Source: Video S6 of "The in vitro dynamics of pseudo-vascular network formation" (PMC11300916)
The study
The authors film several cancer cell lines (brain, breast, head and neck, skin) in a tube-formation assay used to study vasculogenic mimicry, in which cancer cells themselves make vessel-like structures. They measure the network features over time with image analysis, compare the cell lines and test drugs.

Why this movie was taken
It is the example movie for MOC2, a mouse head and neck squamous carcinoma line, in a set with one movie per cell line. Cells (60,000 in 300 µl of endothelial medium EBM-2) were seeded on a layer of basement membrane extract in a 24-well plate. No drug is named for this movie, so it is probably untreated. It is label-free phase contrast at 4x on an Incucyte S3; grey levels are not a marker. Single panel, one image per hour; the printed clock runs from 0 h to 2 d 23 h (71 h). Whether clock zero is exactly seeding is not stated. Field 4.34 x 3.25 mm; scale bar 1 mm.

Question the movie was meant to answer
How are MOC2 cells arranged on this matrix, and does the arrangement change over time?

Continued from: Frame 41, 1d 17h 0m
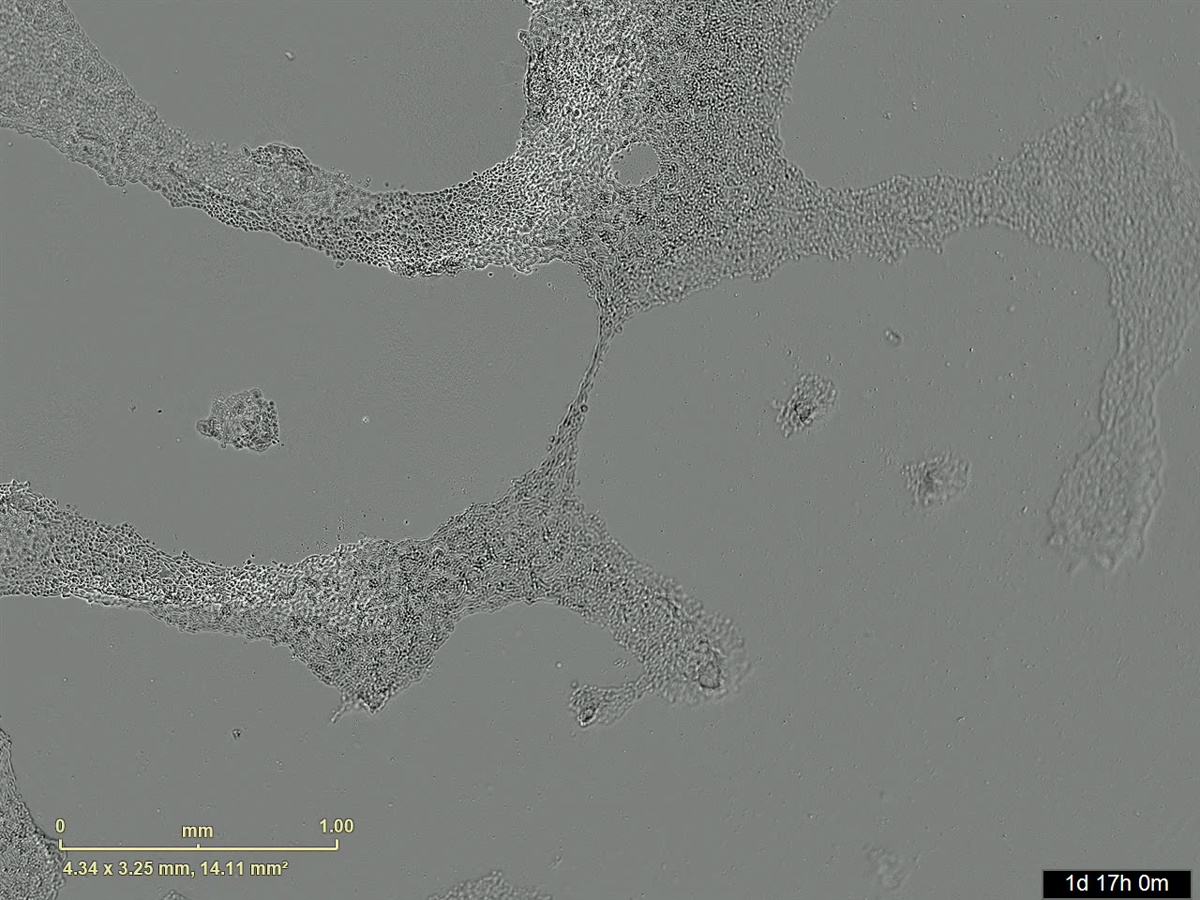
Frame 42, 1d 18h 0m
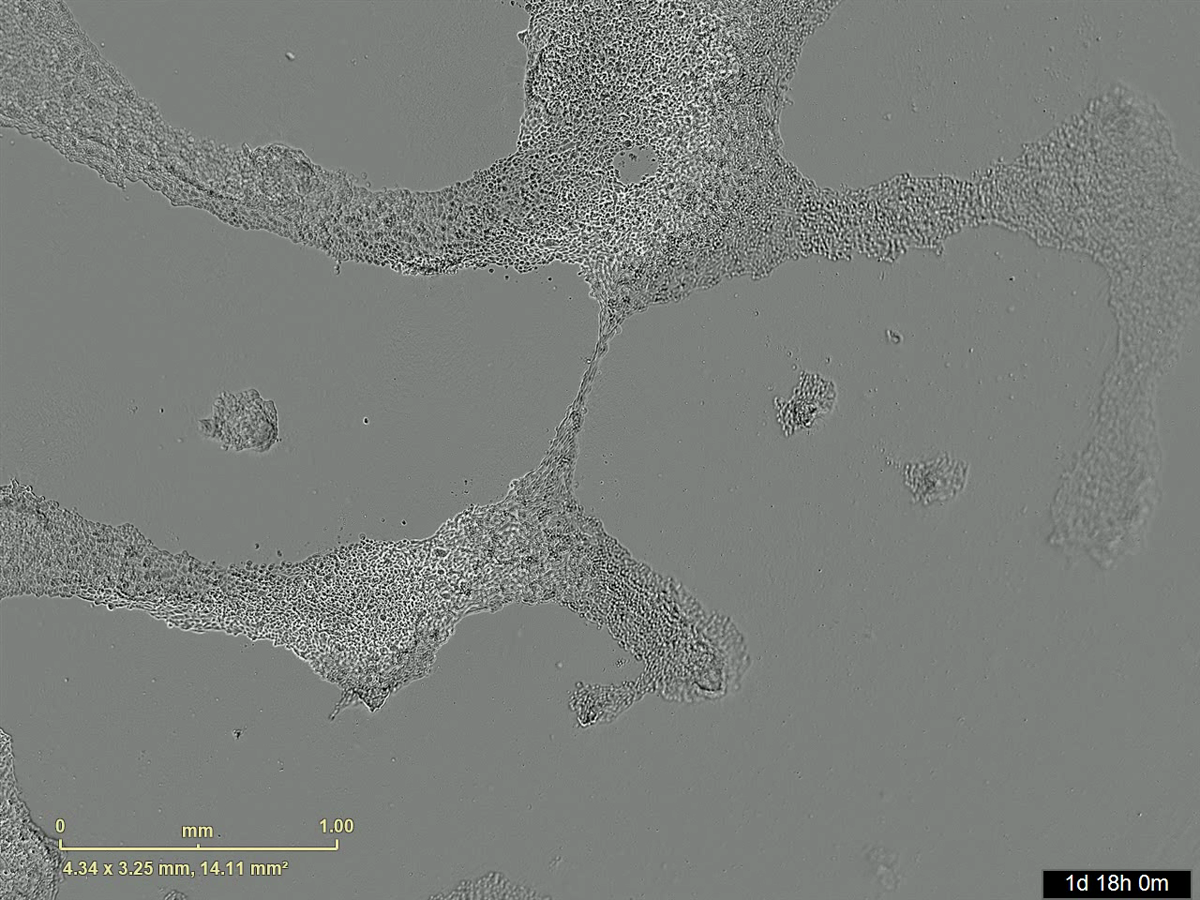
The MOC2 network is holding its shape, with no link made or lost in this hour. The surviving neck is still a continuous strand about two or three elongated cells wide, fanning into both junctions at about the same length. Pulling and cell-cell adhesion therefore seem close to balance here, probably helped by grip on the matrix, and any draining of cells into the junctions is too slow to resolve in one hour. The island bridge to the lower right arm also persists.

The one possible change is at the upper mesh, where the gap measures about 0.15 mm against 0.17 mm. That fits the slow closing seen since 20 h, by crowding or crawling of the surrounding cells, but the difference is small and its edge is sensitive to focus. The dark specks within it could be debris or a few stray cells. The crisper cobblestone texture in parts of the cords reflects a shifted focal plane, not cells rounding up or changing state.

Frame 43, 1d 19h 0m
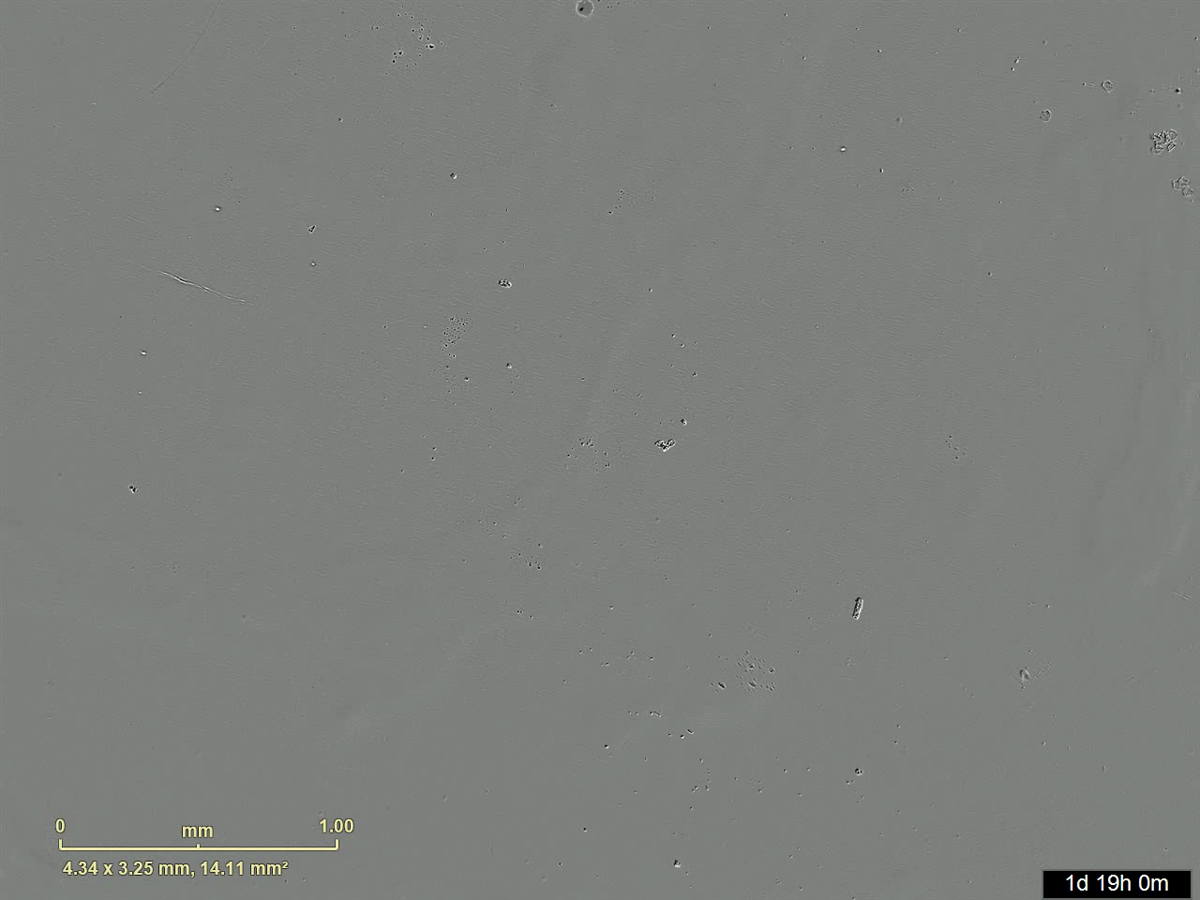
The MOC2 network has most likely not changed. As at 40 h, the cells have dropped out of focus, and the sharp scratch and specks again suggest a plane on the plastic below the gel. Faint shading follows the right arm, the lower margin of the lower cord down to its spur, and roughly the line of the surviving neck with the adjoining upper edge of that cord, as expected if the cell masses are still overhead.

Detachment or mass death within an hour is unlikely: the cords were intact and cohesive at 42 h, no rounded cells or debris trace their outline, and the earlier blank was followed by the same network an hour later.

The shading is too blurred to show whether the thin strand, the island bridge or the upper gap changed. The balance between pulling and adhesion therefore cannot be judged at this hour, and the next in-focus frame must test it.

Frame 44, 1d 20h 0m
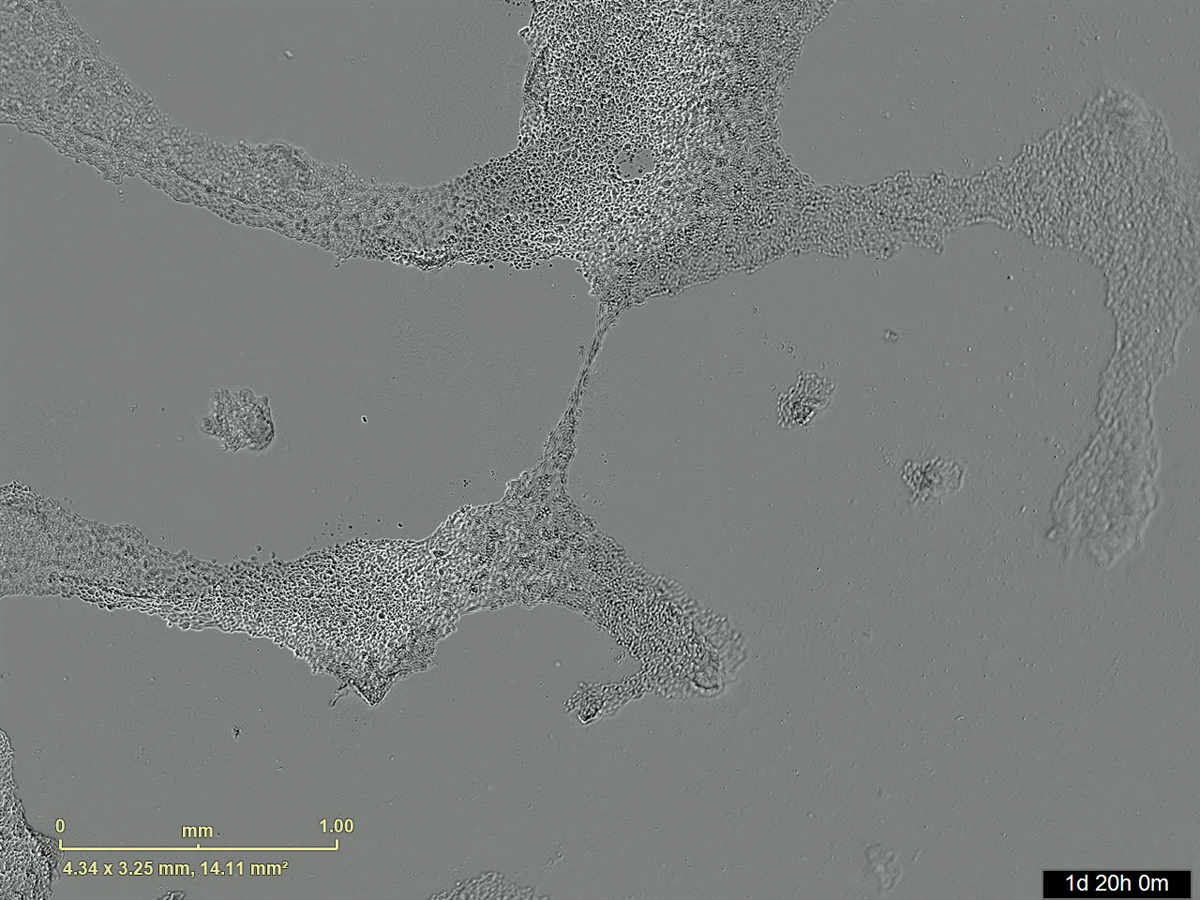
The MOC2 network persisted through the second apparent blank. The same cords, islands and links are back within an hour, far too fast for rebuilding, so the loss-of-focus reading at 43 h holds and neither blank should count as collapse.

The surviving neck still joins the two branches. Its upper half is a strand only about 30 µm across at its thinnest, perhaps two elongated cells, while its lower half widens into a cone of aligned cells. That taper fits cells gathering at the lower junction while the few that remain carry the tension, with adhesion still holding. It is at most slightly thinner than at 42 h, and one still frame cannot separate draining from stretching.

The former island also remains joined to the lower right arm, now as a hooked tail. The upper gap is roughly 0.13 mm, consistent with continued slow closure, though the change since 42 h is within measurement error.

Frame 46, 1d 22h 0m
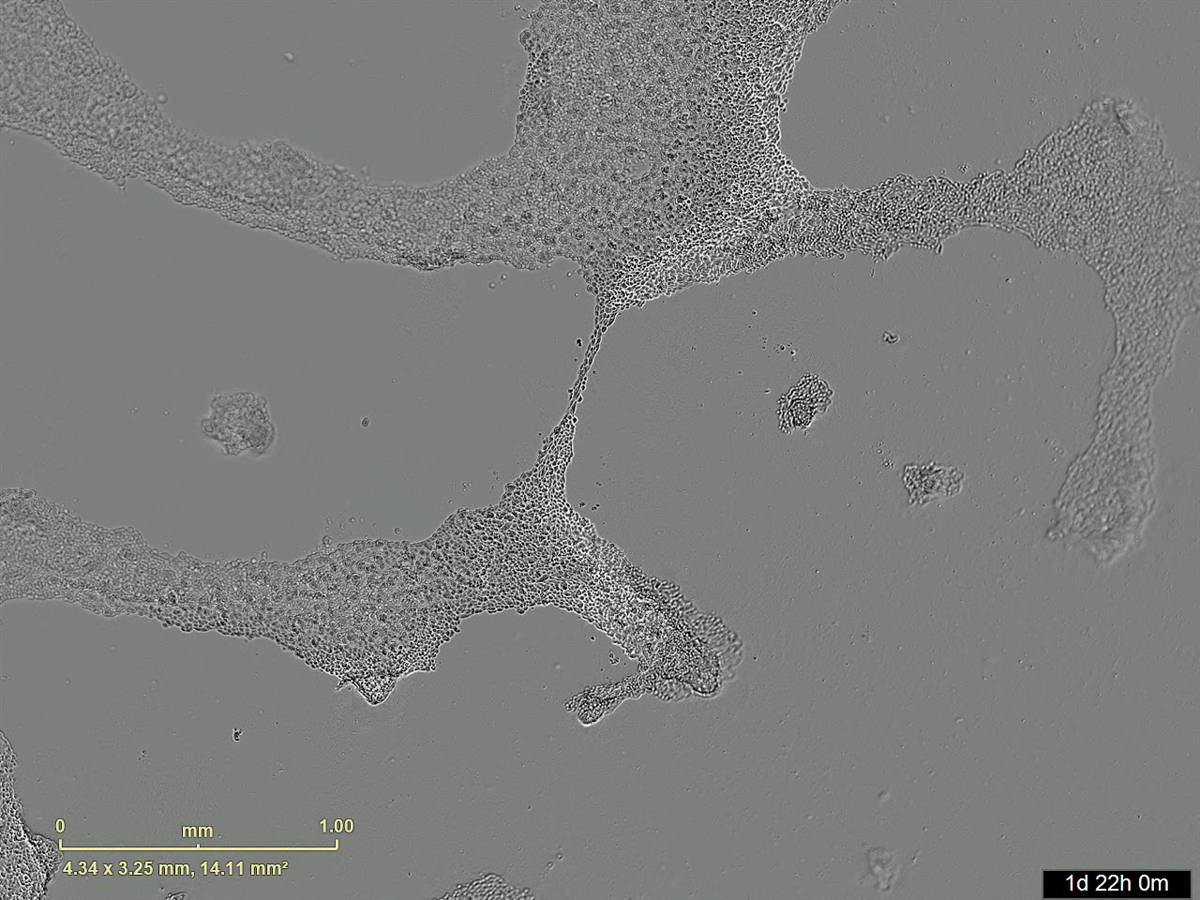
The MOC2 network is still holding, with no link visibly made or broken in these two hours. The surviving neck runs unbroken between the two branches, about 20 to 30 µm across at its thinnest, just above the cone of cells leading into the lower junction. Individual cells now show as one or two files lying end to end, so very few cell-cell contacts probably carry the load. Neither the strand's length nor the position of the cone has clearly changed, so draining or stretching must be slow here, and adhesion, probably with matrix grip, still matches the pull.

The hooked tail remains attached to the lower right arm. It looks slimmer, which could mean its cells are compacting, but most of this appears along with a focus shift at 46 h. The same shift explains the cells' rounder, darker look. The upper gap, clearly open at 45 h, shows at 46 h only as a small pale patch roughly 0.06 mm across among the cobblestone-like cells. That is probably the last of the opening, so the surrounding cells seem close to sealing it but have not clearly done so.

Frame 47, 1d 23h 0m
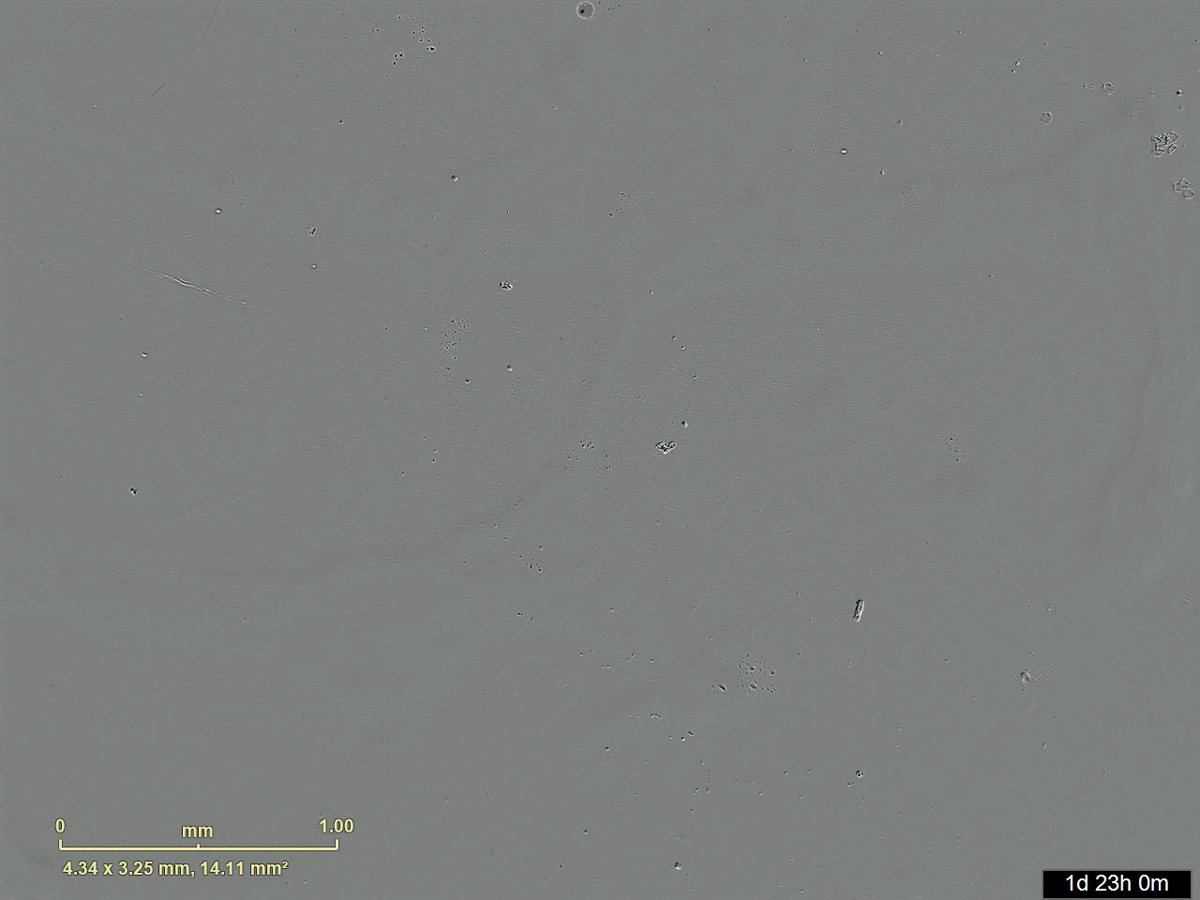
The MOC2 network most likely remains in place. This is a third loss of focus like those at 40 and 43 h, with the scratch and specks again sharp and the cells out of view. Faint shading still follows the lower cord down to its spur, the line of the surviving neck up into the upper junction, and the right arm. The cell masses, possibly with gel they have deformed, therefore probably still lie above the focal plane.

Real loss within an hour would require the whole cohesive sheet to detach or die, yet no folded sheet or trail of rounded cells appears, and the same network returned after both earlier blanks.

The shading is far too broad to resolve a strand one or two cells wide, so it cannot show whether the neck survived the hour. Whether the hooked tail still holds, and whether the upper gap has closed, also stay open until focus returns.

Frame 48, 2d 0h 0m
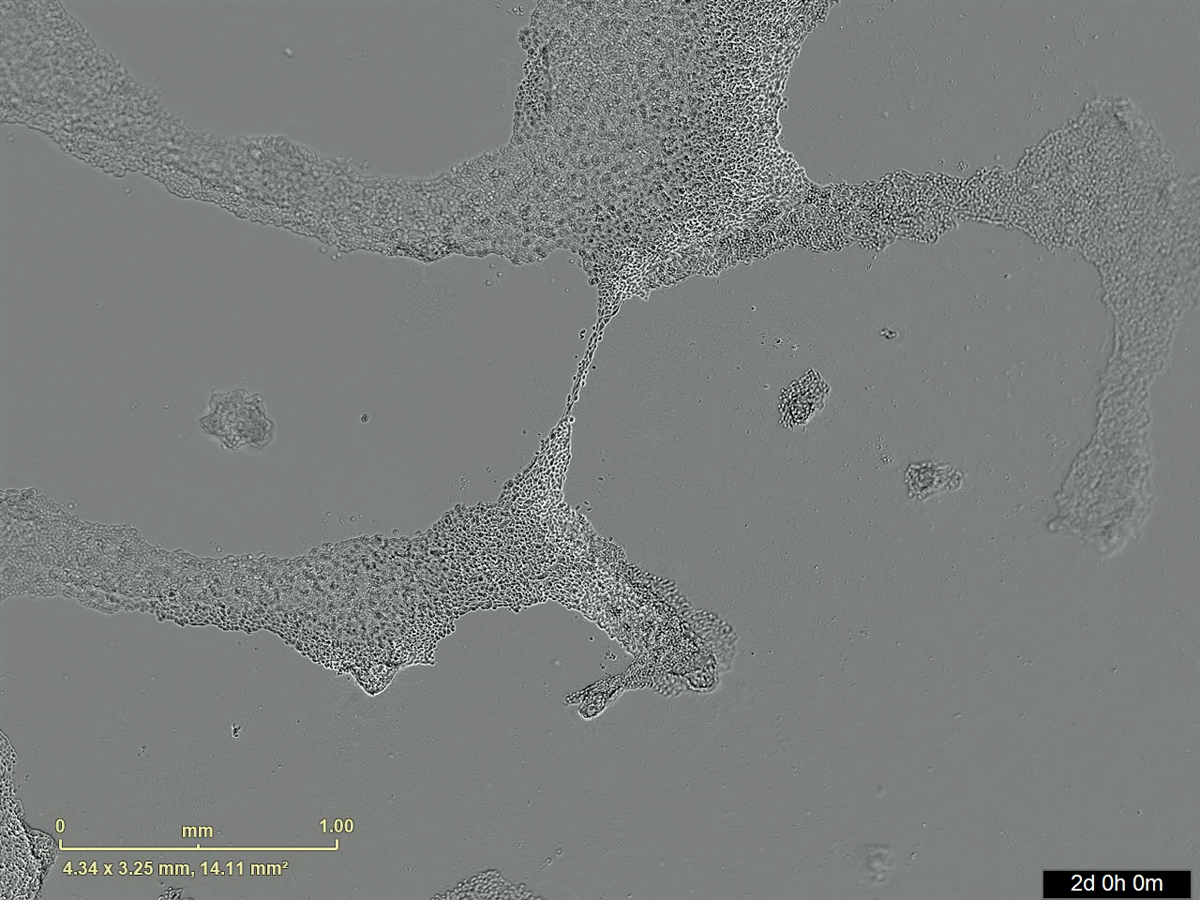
The MOC2 network has survived its third apparent blank. The same branches and islands are back within an hour, so the loss-of-focus reading at 47 h holds and none of the blanks was a collapse.

The surviving neck is still continuous, with one or two files of elongated cells about 20 to 30 µm across, thinnest just above the lower cone. That matches 46 h, so the few cell-cell contacts there still withstand the pull, and draining or stretching remains slow. A few small rounded bodies sit along the strand; they could be rounding cells or debris, and do not show that it is failing.

The hooked tail also remains joined to the lower right arm, so the link has outlasted the blank. No clear opening is visible in the upper sheet, where cobblestone-like cells now crowd the last of the gap. This part is not in the sharpest plane, however, and a pocket only a few cells across could be hidden. The gap is therefore small or just closed; crowding or crawling of its neighbours would explain either.

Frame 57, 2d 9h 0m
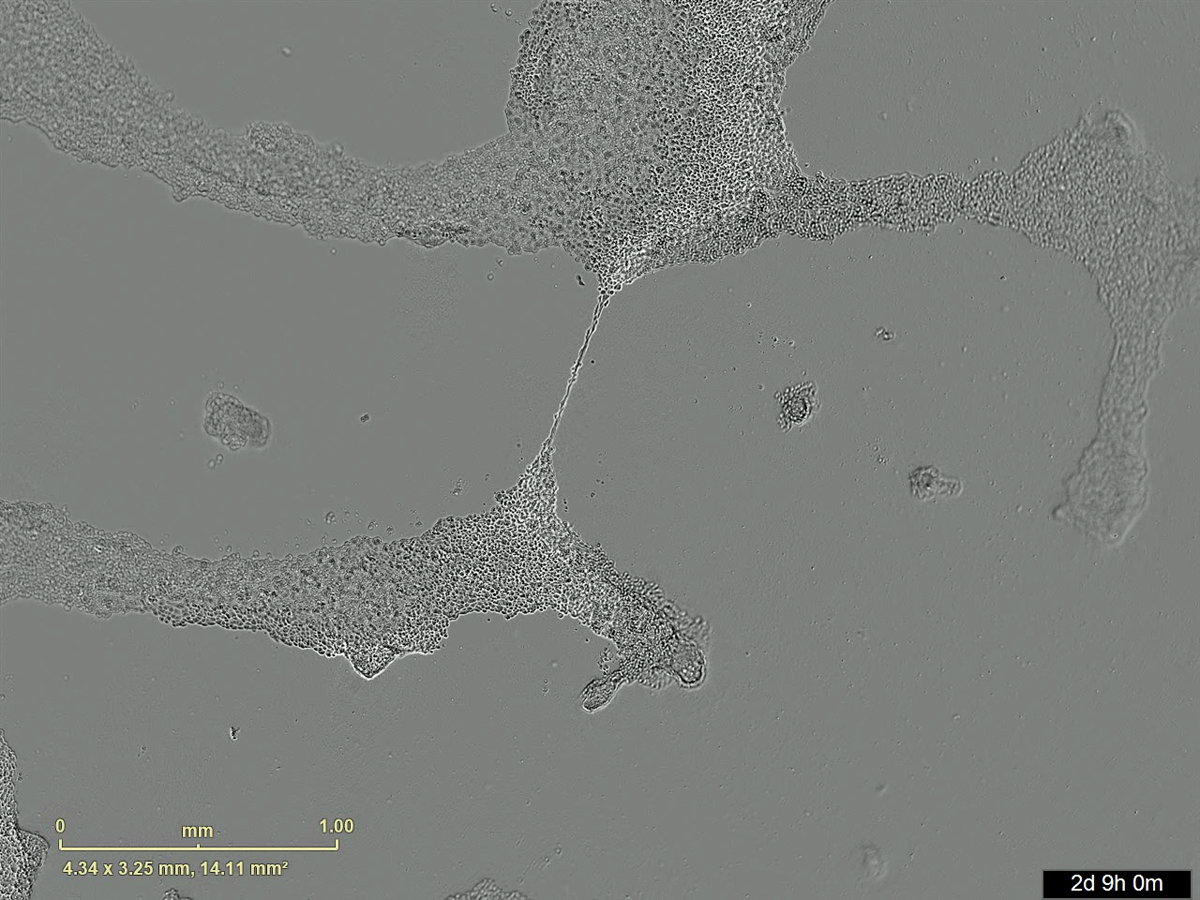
The MOC2 network keeps compacting under tension, and its surviving neck has been drawn out without breaking. The strand is now roughly a single file of very elongated cells, straighter than at 48 h. It lengthened from about 0.4 to 0.55 mm, while the two branches it joins barely moved apart. The gain came at both ends: the tip of the lower cone retreated toward its branch and the fan of cells at the upper root also drew in. Cells there were probably gathered into the junctions by cohesion and contraction, leaving fewer cells stretched between, so draining and stretching probably act together.

The upper gap also closed in this interval. A pocket about 0.06 mm wide was still open at 50 h, was barely visible at 51 to 52 h, and was gone by 54 h, so the surrounding cells finished sealing it.

Elsewhere, the right arm narrowed from about 0.27 to 0.2 mm near its middle, and the limb descending from it also slimmed. The lower right arm and its hooked tail shortened and rounded but stayed joined, and the small islands became more compact. Any cell division is evidently not refilling the gaps.

